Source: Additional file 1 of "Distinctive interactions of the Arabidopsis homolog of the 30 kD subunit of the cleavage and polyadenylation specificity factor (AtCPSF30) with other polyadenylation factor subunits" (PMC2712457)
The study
The authors over-express fluorescently tagged subunits of the Arabidopsis Cleavage and Polyadenylation Specificity Factor (CPSF), which takes part in mRNA 3' end formation, in tobacco leaf cells. They use confocal microscopy to examine where the proteins are and how co-expressing them affects this.

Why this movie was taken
It is part of the basic description of AtCPSF30 without any co-expressed CPSF partner. A Nicotiana tabacum leaf was bombarded with plasmids for DSRed2-AtCPSF30 (DSR; red fluorescent protein fusion) and GFP-AtZFP11 (nuclear marker, green), both driven by the 35S promoter; leaves were kept about 48 h after bombardment. Chloroplasts are also displayed, through their own fluorescence. All signals are overlaid in one panel. The caption does not give the display colours; DSRed2 and chloroplasts probably account for the orange to red signals. There are 26 images, one every 2.213 s, about 58 s in total; 40× objective. No clock or scale bar is visible.

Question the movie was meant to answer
Where is tagged AtCPSF30 in the cell relative to the nuclear marker and the chloroplasts, and does its distribution change over time?

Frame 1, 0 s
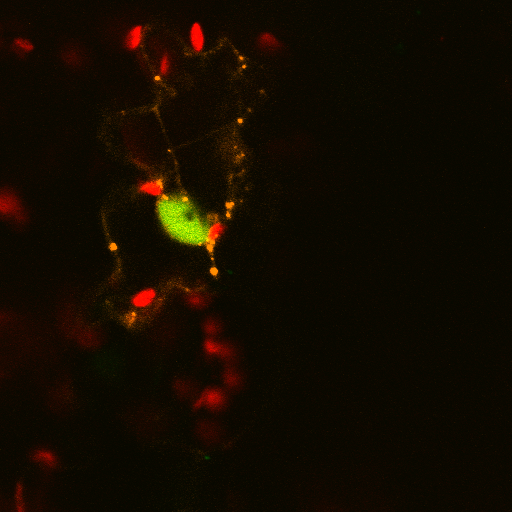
This transformed tobacco leaf cell, probably epidermal, carries its cytoplasm as a thin layer against the wall and as strands crossing a large central vacuole, which is the dark space around the nucleus. The nucleus sits where several strands meet. In plant cells generally, actin and myosin stream organelles along such strands. CPSF works in the nucleus, where it recognises polyadenylation signals in pre-mRNA, and other work shows that CPSF30 binds RNA, so a purely nuclear pattern might be expected. The experiment asks where AtCPSF30 goes when over-expressed without added CPSF partners.

At the start, much of the DSRed2-AtCPSF30 is cytoplasmic. It lies faintly along the strands and cortex and is concentrated in discrete bodies of varied size, strung along strands and clustered at the nuclear edge beside chloroplasts. GFP-AtZFP11 fills the nucleus except for one small excluded region, possibly the nucleolus. The overlay is compatible with some AtCPSF30 inside the nucleus, but the strong GFP signal makes this hard to judge. The bodies could be RNA-protein granules, organelle-associated protein or aggregates favoured by over-expression and DSRed2's tetramerisation. Chloroplasts without surrounding DSRed2 signal probably belong to untransformed neighbours. One frame cannot show whether the bodies move.

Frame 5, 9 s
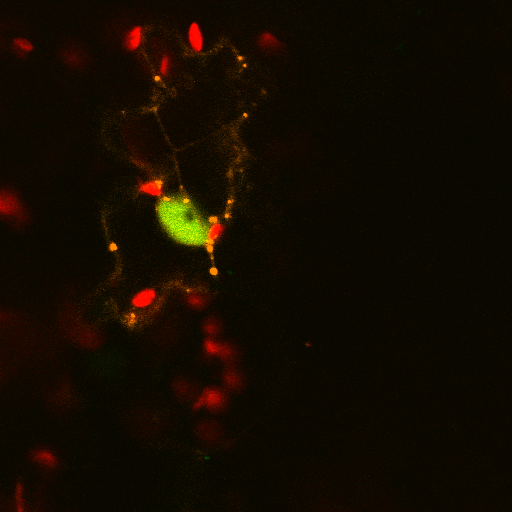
Some of the AtCPSF30 bodies are being transported along the cytoplasmic strands while others stay put, which answers the question of whether they move. One small body travels down the strand toward the nucleus at every step, covering over half a nuclear length in 9 s and going farthest in the last 2 s. Along the cytoplasm on the far side of the nucleus, another body leaves a cluster and moves away from the nucleus, while close neighbours barely shift.

Such steady, opposite runs argue against diffusion or drift of the whole leaf. They fit actin-myosin transport, with the bodies either attached to motor-driven organelles or carried by local streaming; nothing here separates these. The larger bodies, chloroplasts and nucleus stay nearly still, so those bodies are probably tethered or outside active tracks. A patch at the nuclear edge beside a chloroplast brightens, perhaps by moving into focus. Arrival near the nucleus is not evidence of import: AtCPSF30's overall distribution is unchanged.

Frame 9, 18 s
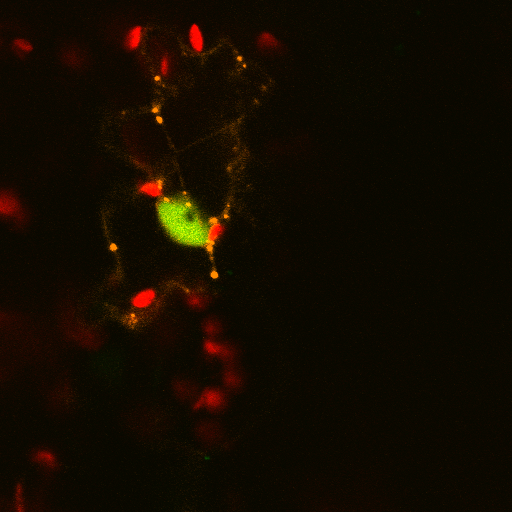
Transport of the AtCPSF30 bodies is intermittent, and each body keeps its own timetable. Two bodies appear at a strand junction on the vacuole's far side from the nucleus; I cannot tell whether they travelled there or rose into focus. One of them then creeps onto the strand toward the nucleus, about a fifth of a nuclear length in 7 s, while the other lags at the junction. On the opposite arm a small body steps away from the nucleus, pauses for about 4 s, then steps farther and dims, perhaps leaving focus. A small body at the strand base, possibly the earlier inward traveller, slows and stops beside the nucleus.

Pauses beside moving neighbours suit motors engaging and releasing actin better than uniform streaming, although changing local flow could do the same. A large body below the nuclear-edge chloroplast shifts slightly in the last 2 s, so size alone may not prevent movement. Traffic relocates bodies without visibly changing AtCPSF30's nuclear-cytoplasmic balance.

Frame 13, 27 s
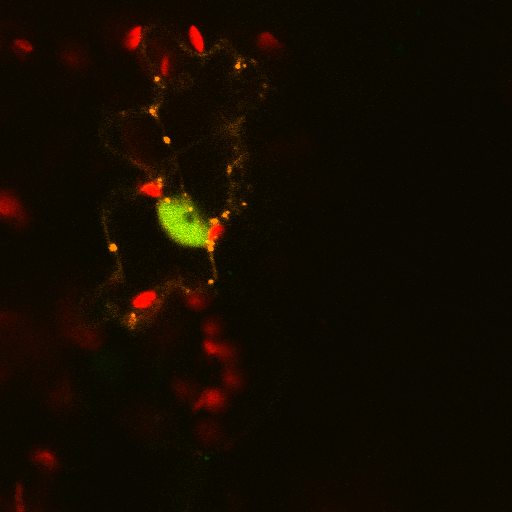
The larger body that had crept off the junction is now being carried along the strand toward the nucleus, about a third of a nuclear length in 9 s. It moves in every interval but fastest at 22–24 s, while its former partner stays at the junction. Its size does not exclude it from transport, and the speed change fits intermittent motor engagement or uneven local streaming.

The large body on the strand beyond the nucleus edges farther away after 20 s and slips off the strand's visible end, then looks smaller by 27 s, more likely because it is leaving focus than because it is dissolving. A small body comes into view in the outer cytoplasm beside the nucleus and runs along it for about a quarter of a nuclear length, neither nearing nor leaving the nucleus, before slowing by 27 s. Another inches over the nuclear margin, probably along the surface, so this is not import. The thin side strand fades as it thins or tilts out of focus. The body on the separate cortical arm stays put, and the nuclear marker and overall AtCPSF30 distribution are unchanged.

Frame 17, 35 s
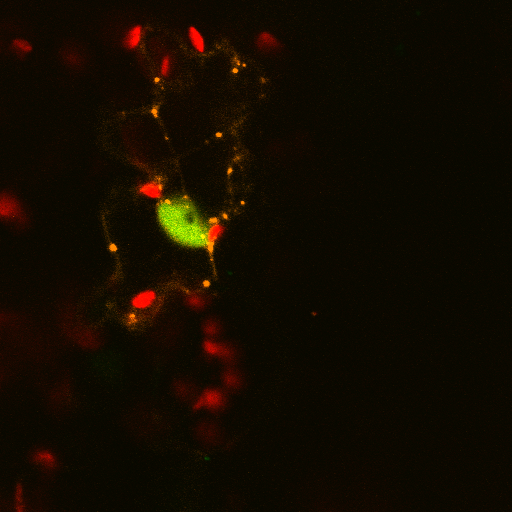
The transport system has rerouted the large AtCPSF30 body at a strand branch, instead of delivering it to the nucleus. The body slows at the branch at 29–31 s, turns sharply onto the side strand, then accelerates toward the far cytoplasm, covering over half a nuclear length in the last 4 s. A smaller body of unclear origin follows from 33 s and keeps a constant distance behind it, as expected if both ride the same flow or track. Another small one leaves the upper junction and takes the original strand toward the nucleus at about half that speed, so the two routes run concurrently and independently.

The small body at the nuclear margin crosses the face of the nucleus beside the excluded region, over a third of a nuclear length in about 4 s, then stalls near the chloroplast by 31–33 s. So fast and directed a run suggests perinuclear cytoplasm above or below the nucleus, not nucleoplasm. From 33 s a second, fainter body sets out along the same path. The large body below the nucleus regains much of its size by 35 s, which supports a passing focus change over dissolution. Nuclear marker and overall AtCPSF30 distribution remain unchanged.

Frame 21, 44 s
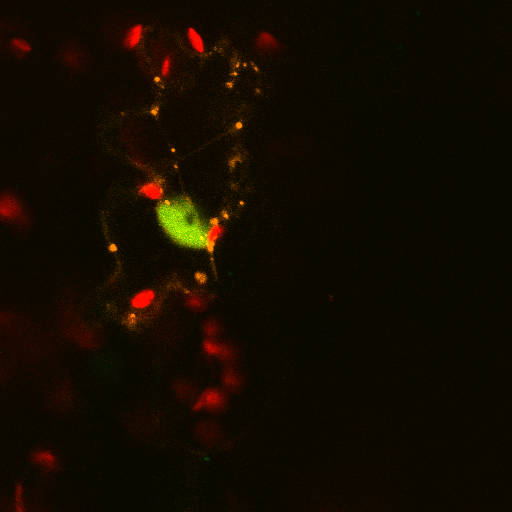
Transport now delivers the large AtCPSF30 body to the cytoplasm on the far side of the vacuole. It slows as it nears the end of the side strand and stops there from about 40 s. On the original strand, the small leading body runs quickly, then slows and halts just past the branch by 42 s. A second small body leaves the upper junction, speeds up and closes to about a quarter of a nuclear length. One strand therefore carries a stalled and a moving body at once, which weakens uniform streaming and leaves separate motor engagement or patchy local flow. Across the nuclear face, the second, fainter body repeats the first one's path and is lost beside the parked body by 42 s, so this route is reused.

In the far cytoplasm another large body creeps back about a fifth of a nuclear length, mostly after 35 s, then dims and turns irregular by 44 s. Between 40 and 42 s a body on the cytoplasmic arm flanking the vacuole blurs out, and the large body below the nucleus shifts, becomes broader and mottled, and its peak dims while its total signal rises by about a quarter. Movement in depth is likely, exposing a wider section of a cluster or coated organelle, although a different body could have replaced it. AtCPSF30's overall distribution relative to the nuclear marker is unchanged.

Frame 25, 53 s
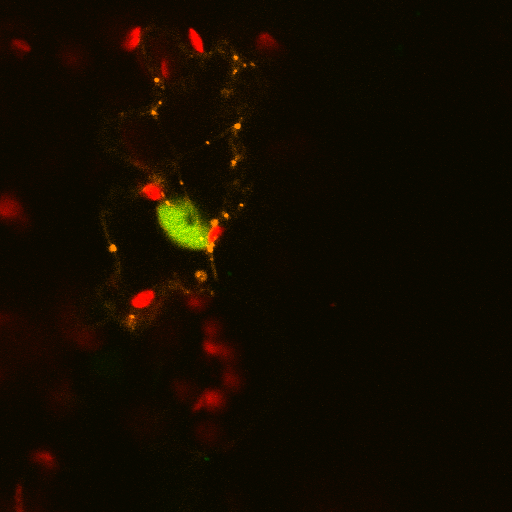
The branch now sorts two small AtCPSF30 bodies in opposite directions. The leading one, stalled just past the branch, stays put until 46 s, then resumes toward the nucleus, advancing about a quarter of a nuclear length without reaching it. The trailing one slows, turns onto the side strand between 46 and 49 s, and travels steadily away for about half a nuclear length, along the large body's route; an exchange of identities between frames is possible but would need longer jumps. Two bodies diverging almost together suggest that each follows its own actin track, although streaming divided at the branch remains possible.

The large body stays at the side strand's far end, so delivery there has lasted over 10 s. In the far cytoplasm, a small body pauses, then runs away from the nucleus from 46 s, while the large body that had crept inward broadens and fades almost to the diffuse level. The body that blurred out of the cytoplasmic arm is sharp again from 46 s, slightly displaced, so such losses can be movements in depth. The body below the nucleus looks granular with a rim clearly brighter than its centre, favouring a cluster or protein around an organelle. AtCPSF30's overall distribution and the nuclear marker are unchanged.

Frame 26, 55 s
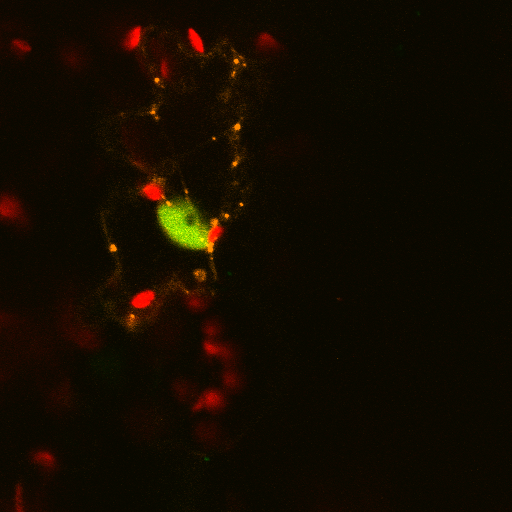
The strand system is still running traffic both ways. The leading small AtCPSF30 body advances about a seventh of a nuclear length and nearly reaches the nuclear margin, while the diverted body moves about a ninth outward along the side strand. If the nucleus is roughly 10–15 µm long (a guess, as there is no scale bar), these bodies move at about 0.5–0.9 µm/s. In related tobacco leaves, organelles and inert protein inclusions that do not bind myosin both average 0.6–1.5 µm/s (PMC4591342), so this speed fits myosin-powered traffic but cannot tell attached cargo from bodies carried by streaming. At the upper junction, the small body just above the cluster is gone and one now lies just below it on the strand; it probably passed through, though focus could explain both.

The large delivered body, and the one stalled over the nuclear edge, stay put, so moving and parked bodies coexist to the end. No body is seen entering the nucleus. For the movie's question, AtCPSF30 without added CPSF partners remains substantially cytoplasmic: individual bodies relocate, but its overall distribution does not visibly change in 55 s. This is too short to exclude slow nuclear exchange.

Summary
In this tobacco cell, thin cytoplasmic strands link the nucleus to the cortex across the vacuole and carry DSRed2-AtCPSF30 bodies along them. Transport is selective and intermittent. From 0 to 18 s, small bodies ran toward and away from the nucleus while neighbours and chloroplasts barely moved. A large body left the upper junction by about 18 s, turned onto a side strand after 29–31 s and parked across the vacuole from about 40 s. Two smaller bodies then reached the same branch. One continued toward the nucleus, and the other turned outward between 46 and 49 s; both were still moving at 55 s.

Independent pauses and diverging routes rule against uniform streaming, but not against branched, patchy flow. Streaming is itself powered by myosin XI, and in related tobacco leaves inert inclusions that do not bind myosin move at organelle-like speeds (PMC4591342). Motion therefore does not show that these bodies carry motors. They may be RNA-protein granules, protein on organelles, or over-expression aggregates; another CCCH zinc-finger protein, AtC3H18, forms mRNA-protein granules when over-expressed in Arabidopsis pollen (PMC9335048). GFP-AtZFP11 stayed in the nucleus, and AtCPSF30's overall distribution did not visibly change.

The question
The movie answers this partly. AtCPSF30 without added partners is clearly present in the cytoplasm, faintly along the strands and cortex and concentrated in bodies outside the area filled by GFP-AtZFP11 (0, 18, 35, 44 and 55 s). Some bodies lie against chloroplasts, notably at the nuclear edge, but many are away from them. Chloroplast autofluorescence hides any AtCPSF30 inside. Within the nucleus the DSRed-type signal follows GFP in nearly constant proportion, even over the excluded region. This fits GFP spill-over or a nuclear pool with the same distribution, and the overlay cannot separate them. That signal does not rise over 55 s. Individual bodies move (compare 18, 35 and 44 s), yet the broad pattern holds. No import is seen, and slow exchange cannot be excluded. This is one over-expressing cell.

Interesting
1. A strand branch directs bodies along different routes (29–35 s and 46–55 s). Crossing actin tracks could act as a switch, or local flow could divide there. The divergence is fairly certain, allowing for possible identity swaps between frames; the mechanism is a guess. Faster imaging with an actin marker and an inert tracer in the same cell would test it. Blocking myosin alone would not, because it also slows inert tracers (PMC4591342).

2. The body below the nucleus becomes broader and mottled from 42 s, with a rim clearly brighter than its centre by 53 s; a second large body, in the far cytoplasm, also broadens and fades (44–55 s). AtCPSF30 may coat an organelle or vesicle, or granules may cluster. The change is clear, but movement in depth or replacement by another body could cause it. Z-stacks with organelle and RNA-granule markers would help, as would a monomeric tag to test for DSRed2-driven aggregation.

3. A body crosses the nuclear face in about 4 s and then stalls beside a chloroplast (27–55 s), and a fainter one follows the same path (33–40 s). Both probably follow a perinuclear track, perhaps to a docking site. Confidence is moderate for the path and low for docking. Rapid z-stacks with nuclear-envelope and actin markers would place them.

